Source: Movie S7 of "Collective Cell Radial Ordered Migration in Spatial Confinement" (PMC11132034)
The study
The authors confine NIH3T3 mouse fibroblasts to adhesive, fibronectin-coated micropatterns surrounded by a non-adhesive PLL-PEG barrier, film them for days, and ask how single cells and the whole group move and how confinement and cell-matrix interactions shape that movement. Cells are treated with mitomycin to block proliferation.

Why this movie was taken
It is a perturbation experiment. Attachment of cells to extracellular matrix depends on Ca2+, so the cells were kept in a Ca2+-free condition to test whether that interaction matters for their collective behaviour. Single panel, differential interference contrast (grey); nuclei were stained with Hoechst 33342 in the general protocol, but no blue channel is visible in the frames supplied. The round cell-covered area is the adhesive pattern, 400 µm in diameter; the surrounding area is the non-adhesive barrier. The printed clock (h:min:s) runs from 00:00:00 to 60:00:00. No scale bar is visible.

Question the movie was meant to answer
Without extracellular Ca2+, how do the confined cells move and how are they distributed within the circle over 60 h?

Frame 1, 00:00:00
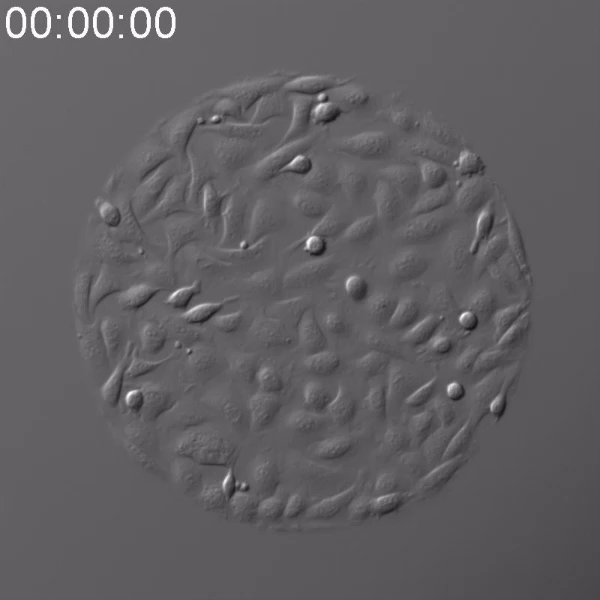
NIH3T3 fibroblasts fill a 400 µm island of fibronectin, which they grip through integrins linked to actin stress fibres; beyond its rim, PLL-PEG gives them nothing to hold. A fibroblast normally crawls by extending a lamella, anchoring it and contracting its rear, while crowded neighbours steer one another by contact and through cadherins. Mitomycin is meant to block division, so later changes in coverage should mainly reflect movement, spreading, detachment or death rather than new cells.

Removing external Ca2+ tests how far group behaviour depends on adhesion. It is not a purely matrix-specific test. Cadherins strictly need Ca2+, whereas integrins also use Mg2+: in other work NIH3T3 cells on fibronectin hold about sixfold harder with Mg2+ alone than without cations, against twofold with Ca2+ alone (PMC4094514). Cell-cell contacts may therefore weaken more than matrix grip.

At clock zero the matrix attachment largely holds. Most cells are flat and spread in a nearly continuous layer that stops sharply at the island's border. Several rim cells lie along the boundary, probably guided by the adhesive edge, but interior cells point in mixed directions, with no clear shared alignment. A minority are spindle-shaped or rounded and stand out in relief, so they are thicker and less spread. The smooth round ones may be weakly attached, not yet spread or about to divide, and a few rough-surfaced ones near the upper rim may be dying. Whether the cells move together cannot be judged from one frame.

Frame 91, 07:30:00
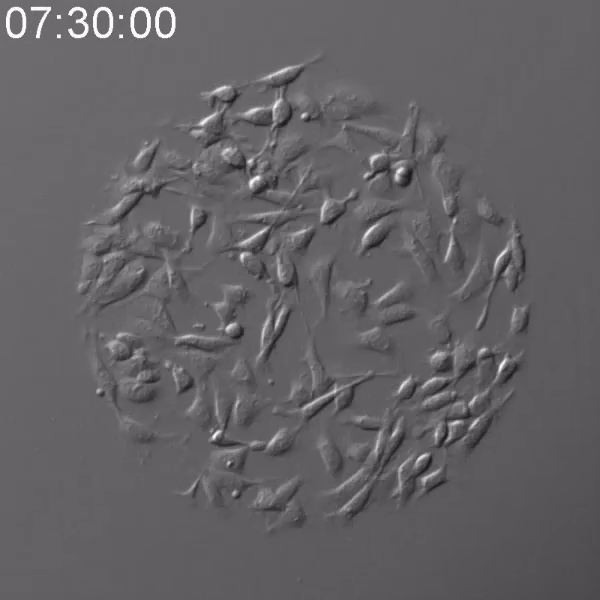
The layer is coming apart into separate, contracted fibroblasts, probably because adhesion no longer balances actomyosin pulling, and the cells become more active as it does so. The breakdown is delayed. During the first 4 h cells lengthen, and many near the border line up along it as a belt, so they still grip and read the adhesive edge. Thin tethers then become more common, and from about 6 h the belt fragments and bare fibronectin opens between cells. By 7.5 h most cells are narrow and thick, with slender tails that probably mark sites still holding while the body retracts. Local movement almost doubles meanwhile, from about 15 µm/h in the first 2.5 h to about 27 µm/h from 6 h, as expected when cells gain free space and lose the neighbours that held them in place.

Smaller footprints explain much of the lost coverage, though some detachment is possible. Cadherin loss would help neighbours separate and weakened integrin grip would allow retraction; the movie cannot apportion the two. Cells remain scattered across the island in mixed directions, with no persistent shared rotation.

A round cell near the centre flattens into a nucleated disc within about an hour, so at least some early round cells were still spreading.

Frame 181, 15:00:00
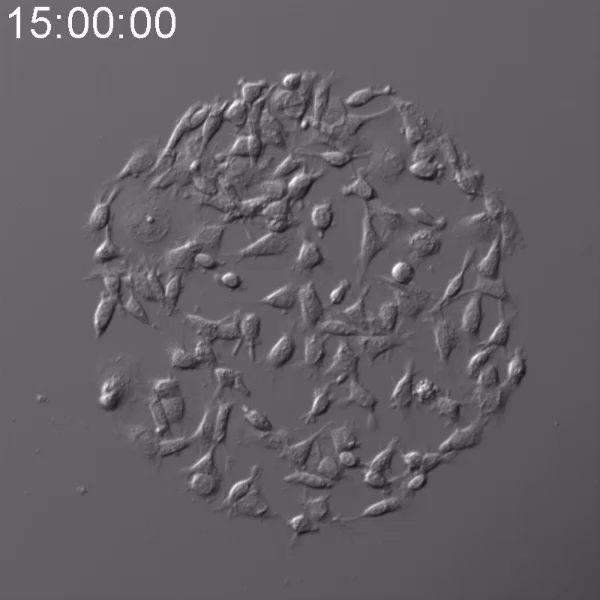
The fibroblasts stay dispersed and are now at their most motile, so losing Ca2+ has broken up the layer without stopping cells from pulling on fibronectin. Local movement averages about 28 µm/h, the fastest of the movie so far, and almost nothing of the pattern survives an hour. Such traction needs integrins, perhaps supported by Mg2+; how strong the grip is cannot be read from shape alone. Cell number does not fall obviously, so smaller footprints, rather than mass detachment, explain most of the bare matrix.

Mitomycin has not stopped every division. Right of centre, a smooth round cell at 8:50 becomes two equal round bodies by 9:20 that elongate by 9:30; beside the right border another is single at 9:30, paired at 9:40–10:00 and respread by about 10:10–10:20. Round cells here are therefore partly mitotic, not simply loose.

The breakdown is not one-way: around 8.5–10 h long cells again line the rim and span the interior. Many then shorten, and by 15 h compact, short-tailed cells predominate, with a looser chain along the border. Cells crowd the upper left while gaps persist elsewhere, but there is no sustained common rotation.

Response varies. One cell near the left rim stays broadly spread and nearly stationary from 12.5 h. At the lower-left rim a large round cell with a smaller round body against it appears by 9:10 and is granular by 15 h, still attached; the small body may be a dead neighbour.

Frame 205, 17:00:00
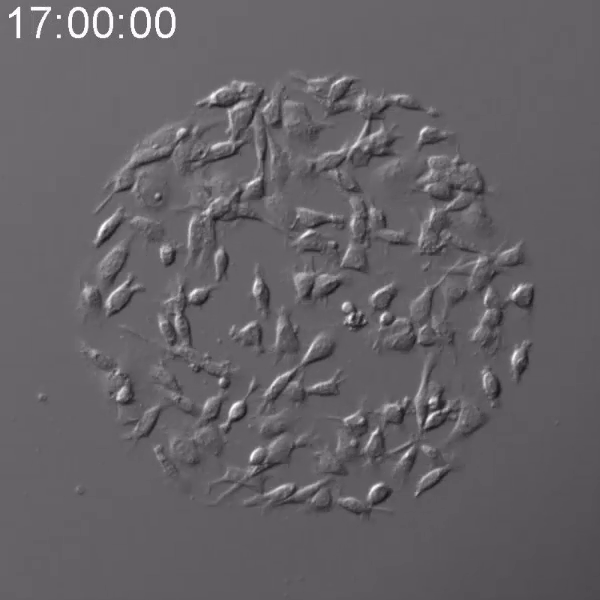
The fibroblasts keep rearranging without thinning out further, so their adhesion, whatever its strength, still supports traction. The upper-left crowd loosens by 15:20 into strands of touching cells across the upper interior, while matrix below them is cleared between about 16:00 and 16:40. One cell stretches between neighbours as a concave arc at 16:20–16:40, the shape expected when a contractile cell is pinned at a few points; by 17:00 that span is gone. Contacts therefore form and carry load but are short-lived, perhaps because cadherin bonds are compromised. Rim cells still follow the border in places, but no shared rotation appears.

Right of centre, a smooth round cell stays single from 14:50 to 15:30 and is two smaller, touching round cells by 15:40, which start to flatten at 16:10. With no other round cell beside it beforehand, this is most likely another division escaping mitomycin, although the daughters are lost among neighbours afterwards. Nearby, a blebbing ball present by 16:30 breaks into a cluster of small spheres by 16:50–17:00, probably apoptotic fragmentation. Division and death thus both occur in this population, at a low rate.

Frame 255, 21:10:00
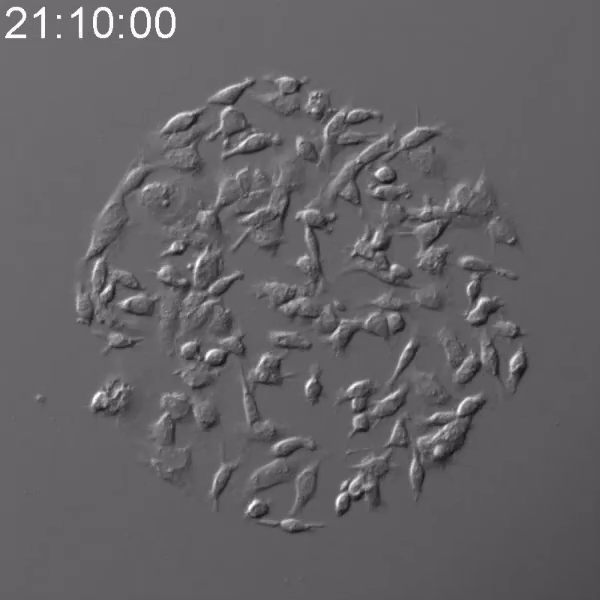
The fibroblasts keep redistributing without a net loss of coverage, so the low-Ca2+ state supports continual local exploration rather than progressive detachment. Cells enter the open centre between about 17:40 and 20:30, while matrix toward the lower left becomes sparser by 21:10. A notch in the upper-right rim at 18:20 is occupied again by 19:40. Low crowding probably lets cells enter free fibronectin, and contacts do not hold them together for long: end-to-end chains cross the upper interior at 19:40–20:30 but are rearranged by 21:10. Neighbouring cells point in different directions, and no common rotation emerges.

Adhesive guidance outlasts this loss of cohesion, since elongated cells repeatedly line the upper-left border. Just inside it, the broadly spread cell remains almost stationary, so low Ca2+ does not force every cell to contract. Near the lower-left rim the persistent round cell is now packed with large clear vesicles from 17:40 to 21:10, with the smaller round body still against it. It may be vacuolating after stress or digesting a dead neighbour's remains; it stays attached, so it need not be dying.

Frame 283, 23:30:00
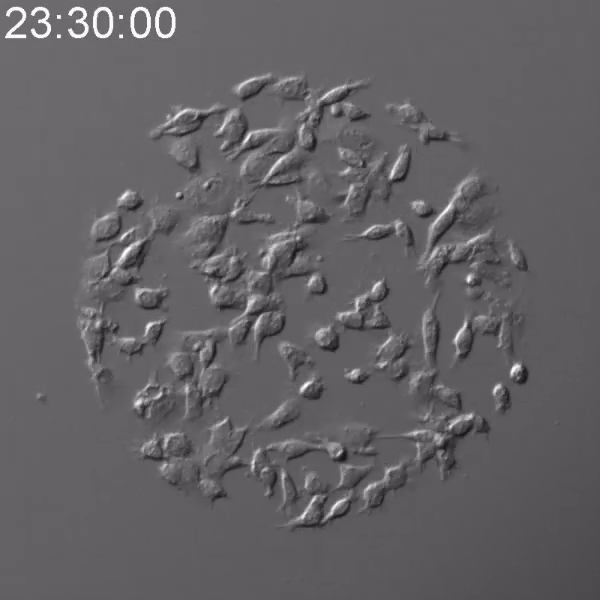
The fibroblasts keep trading places on the island, so adhesion supports traction but holds no arrangement for long. The sparse lower-left border fills with cells, some curving along it, by 21:40–22:20, while the upper-left belt breaks up and leaves a notch by 23:00. Edge guidance thus persists, but no stretch of rim keeps its cells. Matrix right of centre opens from 22:40 as cells gather left of it and along the lower border, without a clear shared rotation.

At 22:40 one fibroblast is drawn into a straight bar with forked ends, probably tensed between a few anchors; that bar is gone by 23:00.

The vesicle-studded cell creeps inward throughout, roughly 40 µm, and ends beside a flat, spread area. It is therefore probably vacuolated yet motile, though neighbours could be dragging it. The broadly spread cell also appears displaced inward, if it is the same cell, so it is not permanently stationary.

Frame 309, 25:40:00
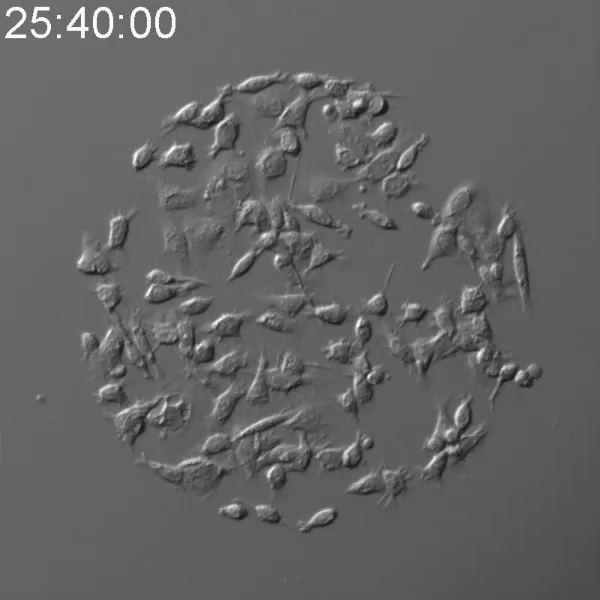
The fibroblasts keep shuffling bare matrix around the island rather than losing coverage. Cells cross the open area right of centre from 23:50, and by 25:20 several lie in loose side-to-side rows through the middle. Meanwhile a gap opens toward the lower right from 24:40. Traction therefore persists, without an evident shared rotation.

Some associations last longer than I implied. A knot of cells near the lower-right rim remains from 23:50 to 25:40; it stretches toward its upper neighbours at 25:00–25:20, then shortens into a spiky star. A thin process also links the central crowd to a cell below it from 25:00 to 25:40. Residual adhesion, or retraction fibres still stuck to fibronectin, could explain both; cadherin binding is not shown.

Elongated cells re-form arcs along the upper-left and right borders at 25:00, which shorten and separate by 25:40. Several smooth round bodies gather at the right edge, perhaps weakly attached or blebbing. The vesicle-studded cell is still attached.

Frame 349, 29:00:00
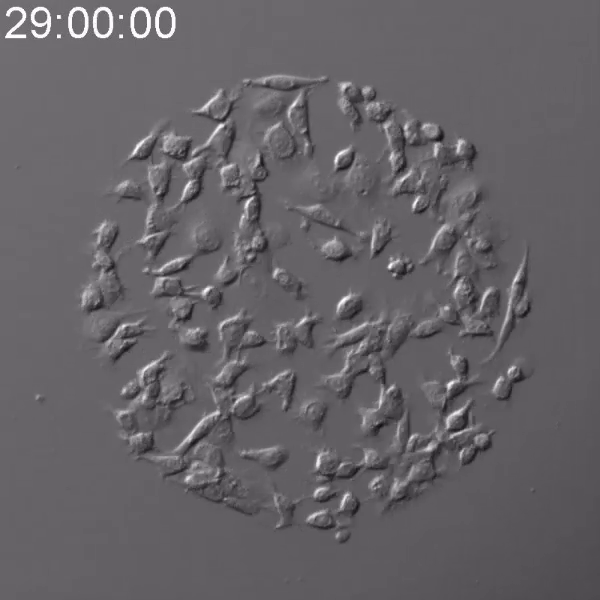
The fibroblasts keep gathering into patches and pulling apart over one to two hours, so traction and reattachment continue without a clear further loss of coverage. A crowd packs the lower left at 26:20–26:40, resolves into branching strands by 28:00 and is looser at 29:00. The central knot persists to about 27:20, then disperses, leaving a cell column to its left and barer matrix at the island's centre. Retraction along remaining anchors probably makes these strands. No shared rotation emerges.

Against this churn, some cells barely move. A spindle above the centre keeps its place and orientation throughout, and very flat cells persist near the top, so adhesion strength probably varies between cells. A long spindle also occupies the right border in most views, so I overstated that no stretch of rim keeps its cells.

A smooth cell at upper right stays round for about 2.5 h from 26:20 and then puts out two tips by 28:50–29:00 without dividing, so rounding can be reversible. At the right edge a round cell carries a thin, clear balloon that enlarges until about 28 h, the swelling expected of a dying cell, yet stays tethered. A cluster of small spheres right of centre at 29:00 suggests blebbing or apoptosis.

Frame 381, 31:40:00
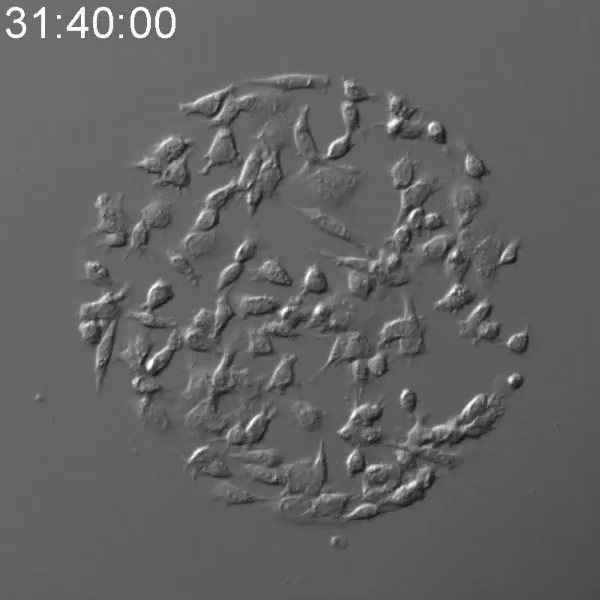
The fibroblasts keep cycling between stretching and recoil, now gathering much of the lower-right population against the adhesive edge. Cells there link into a broken chain by 30:40, and by 31:40 they form a compact cord that leaves matrix above it bare. Edge guidance plus contraction of touching cells probably builds the cord, though true cadherin adhesion is not shown. The opposite happens at the lower left, where a flat, concave margin at 29:20–30:00 breaks up and mostly clears by 30:40. A taut strand left of the lower centre forms by 30:00, lasts to 30:20, then is gone, so such tension-bearing spans are brief. No shared rotation or obvious net cell loss appears.

Stationary cells persist beside these movers: the spindles above the centre and on the top rim, and a flat rounded cell below the centre, hardly shift.

The right-border spindle has left by 29:20, so that occupancy was temporary after all. The sphere cluster is unidentifiable by 30:00, leaving apoptosis unproven.

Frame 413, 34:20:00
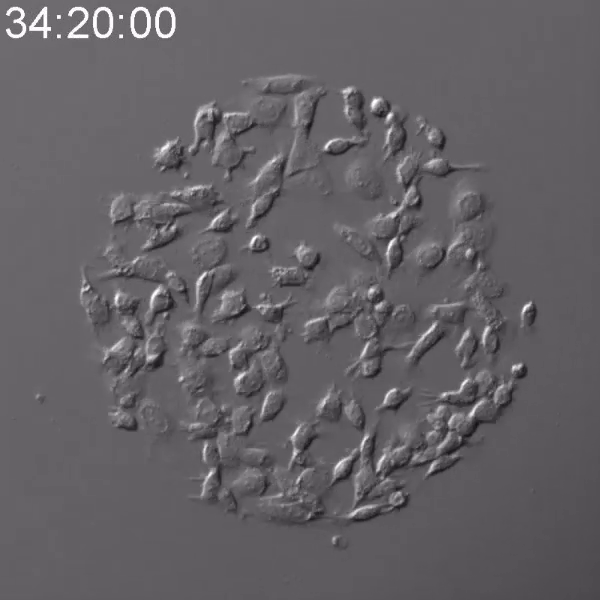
The fibroblasts keep contact-rich groups for a few hours while members rearrange, so cohesion is dynamic rather than absent. The lower-right cord persists along the adhesive edge throughout, but it thickens, breaks and re-extends at 32:40–33:20, then loosens into a belt of distinguishable cells by 34:20. Right of centre, cells gather into a row by 32:40, which becomes a knot with thin radiating processes at 33:00–33:20 and spreads into a looser patch by 34:00. A process still links this patch to a neighbouring spindle at 34:20. Contraction against a few lingering anchors, then respreading, would explain the sequence; the bond type remains unknown.

Several cells, notably toward the upper right, are now flat discs around a central nucleus. They probably adhere all round without a dominant front, so low Ca2+ still permits spreading without polarity. No shared rotation or clear net loss appears.

One correction: the spindle above the centre does move, gliding roughly 30 µm mostly along its own axis; the top-rim spindle barely shifts.

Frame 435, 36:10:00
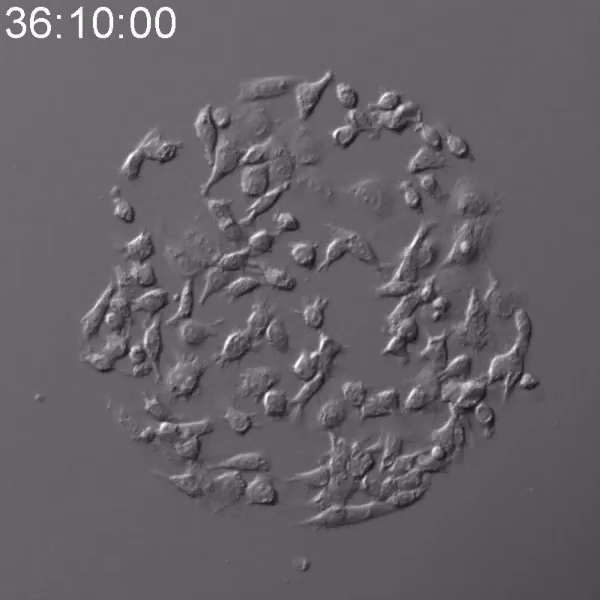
The fibroblasts again trade a contact-rich group for bare matrix, and the group comes apart within an hour, about as fast as it gathered. The patch right of centre holds together until 35:20 with broad, spread members, then by 35:40 resolves into a string of spindles. A thin process still joins two of them at 35:40–35:50; by 36:10 that link is gone and the cells lie on either side of open fibronectin, some toward the centre and others in a column to the right. Members probably crawl or recoil apart once a few remaining anchors or contacts fail.

At the lower right, cells re-form an edge cord at 35:00, and by 36:10 many crowd above a long cell lying along the bottom border, so adhesive guidance persists. The upper-left border empties at the same time. No shared rotation or clear cell loss appears.

The flat discs toward the upper right hardly move, supporting the idea that spreading without a dominant front gives little net migration. The spindle above the centre also stays put, so its earlier glide was intermittent.

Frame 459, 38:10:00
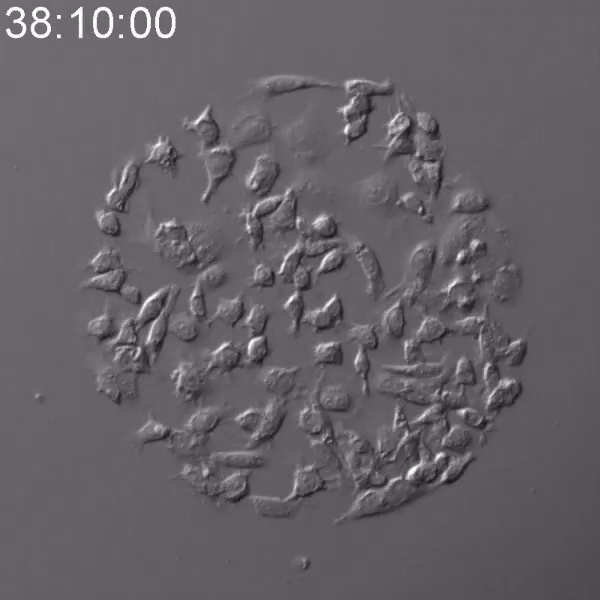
The fibroblasts disperse back into open fibronectin, so the large bare area right of centre is not a lasting exclusion zone. Cells cross it from 36:30, and by 38:10 compact, mostly separate cells dot the centre at fairly even spacing. Ordinary crawling into free matrix could produce this; contact repulsion may add to it, but the movie does not isolate it. The pace has eased to about 18 µm/h, roughly two thirds of that at 7.5–15 h, so cells still explore but more slowly. No shared rotation or clear cell loss appears.

Contractile links still form on the way. A diagonal strand of touching cells crosses the lower right at 36:50 and has broken up by 37:10. Right of centre, a cell trails long processes from about 37:10 to 37:50, then that stretched form is gone by 38:10, so such spans can outlast 20 minutes. Beside it lies the same spindle that earlier sat above the centre, recognisable by a vacuole near its upper end; it has drifted right of centre along its own axis and again stays nearly in place.

Edge guidance persists: a long cell follows the bottom border, the top-rim spindle narrows along its edge toward a neighbour, and the upper-left border is loosely reoccupied. The flat discs near the top barely move.

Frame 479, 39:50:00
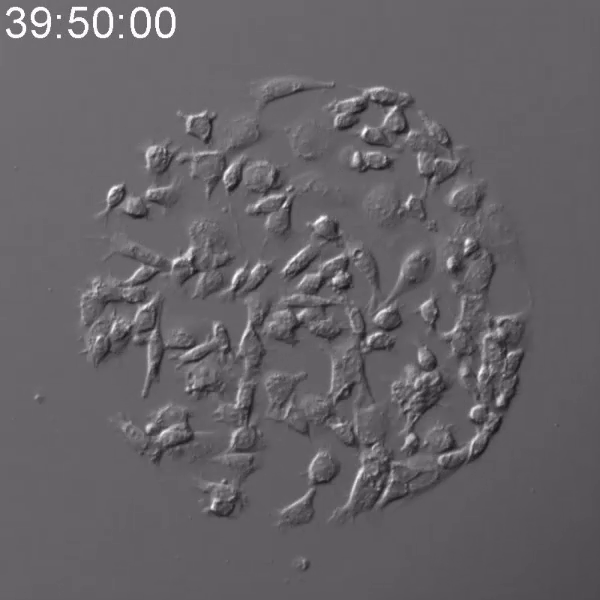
The fibroblasts swing back from scattered to clustered within about an hour, with contraction locally overpowering their grip on fibronectin. By 38:20 central cells already touch in an arch, so the even spacing at 38:10 was momentary and is weak evidence for contact repulsion. At the lower right, crowded cells form a curved band by 39:20, much of which collapses by 39:40 into a compact, spiky clump ringed by bare matrix. Members may hold together through residual cadherins, Ca2+-independent adhesion or tangled processes; the movie cannot say which.

Cells beside the clump instead stay strung along the adhesive border as a cord, and others form columns through the interior by 39:50, one including a strongly stretched cell. Edge anchoring probably resists inward collapse.

The vacuolated spindle right of centre remains nearly in place. The cell next to it, which had been a flat disc, draws out a tail by 38:20 and keeps a teardrop shape whose point converges on the spindle's tip. A disc can therefore become polarised without migrating, and both cells seem locally anchored. The other flat discs barely move either. No shared rotation or clear cell loss appears.

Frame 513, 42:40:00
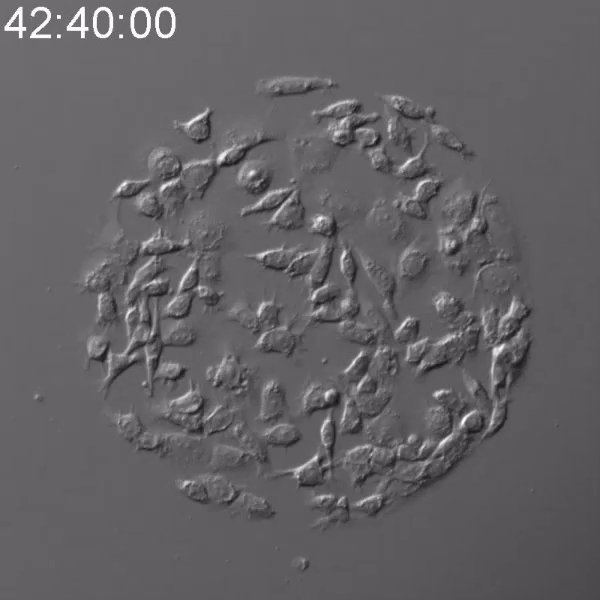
The fibroblasts undo the lower-right clump almost at once: by 40:20 separate, partly stretched cells have replaced it. Its members therefore remained viable and could regain traction, and I overstated how firmly they must hold together; brief contact or entangled processes could suffice.

Cells then gather lower down, joining an irregular sheet against the adhesive border by 41:20. This breaks into looser groups by 42:10, and by 42:40 many form a belt following the edge, so contact and edge guidance again build an arrangement that is continually remodelled. On the left, stretched cells bound an angular bare patch at 42:10, as expected when contractile cells pull between few anchors, but it is lost by 42:40 as cells crowd into strands.

Right of centre, the teardrop cell loses its tail between 40:40 and 41:20 and rounds into a disc with little displacement, so its body, not only the tail tip, was probably anchored. Its elongated neighbour and the top-rim spindle also stay put. No shared rotation or clear cell loss appears.

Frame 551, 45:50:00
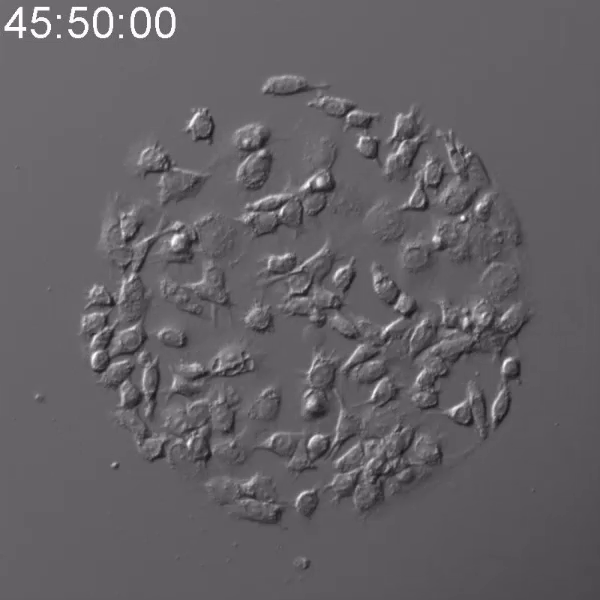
The fibroblasts split their edge belt into two clusters, probably because contraction along it outpulled its weaker grips on fibronectin. The lower-right belt is still continuous at 43:10. By 43:40 part of it has drawn into a clump near the bottom and the rest has gathered higher on the right, leaving bare matrix between them. A thin strand along the border spans part of this gap and is still faintly visible at 45:50; it is probably a retraction fibre left on the adhesive edge. The clump lasts at least two hours, with thin, flat margins fanning out around it at 44:40–45:20, so contraction and spreading coexist. Above it, cells gathering right of centre form a loose band to the right rim by 45:50.

The elongated cell right of centre shortens between 43:10 and 43:40 yet keeps its place, as its disc-shaped neighbour did, so elongation was not what held it there. On the left, cells re-form a column along the border. No shared rotation or clear cell loss appears.

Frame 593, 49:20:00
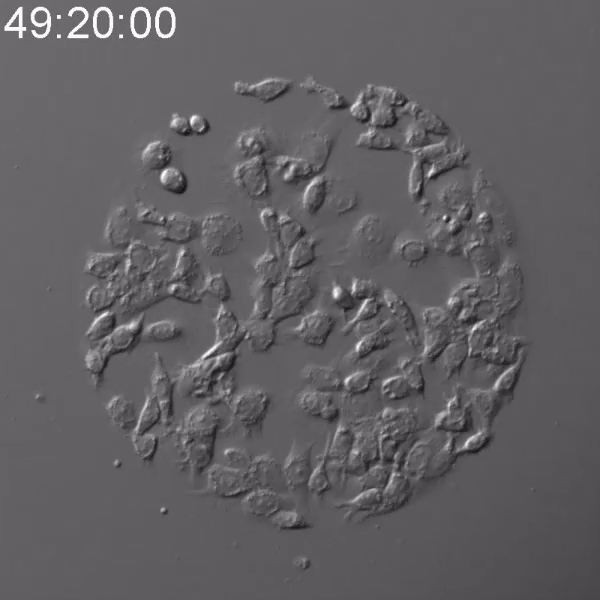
Two fibroblasts at the upper left let go of their spread shape without leaving fibronectin, and one very probably divides. A spiky cell rounds up by 47:00 and stays smooth and round until 48:40. At 48:50–49:00 it throws out large lobes, and by 49:10–49:20 two smaller round bodies lie side by side. That is the sequence of a mitosis escaping mitomycin, with blebbing of the kind that accompanies division in some cell types (PMC4632591); respreading daughters are still needed to exclude death. A triangular neighbour rounds within about 20 minutes between 47:50 and 48:10 and is becoming oval by 49:20, so it may be following the same course. The third cell beside them only domes up, keeping a rough surface and attached fringe.

Elsewhere the remodelling continues at a falling pace, about 15 µm/h. Cells refill the lower-right rim gap, forming a border cord by 48:40, while the bottom clump loosens. The left border column broadens into a flat sheet by 48:40–49:20, so touching cells can still spread together. No shared rotation appears.

The flat discs barely shift, but the top-rim spindle glides roughly 20–25 µm along its edge, so its stationarity was temporary.

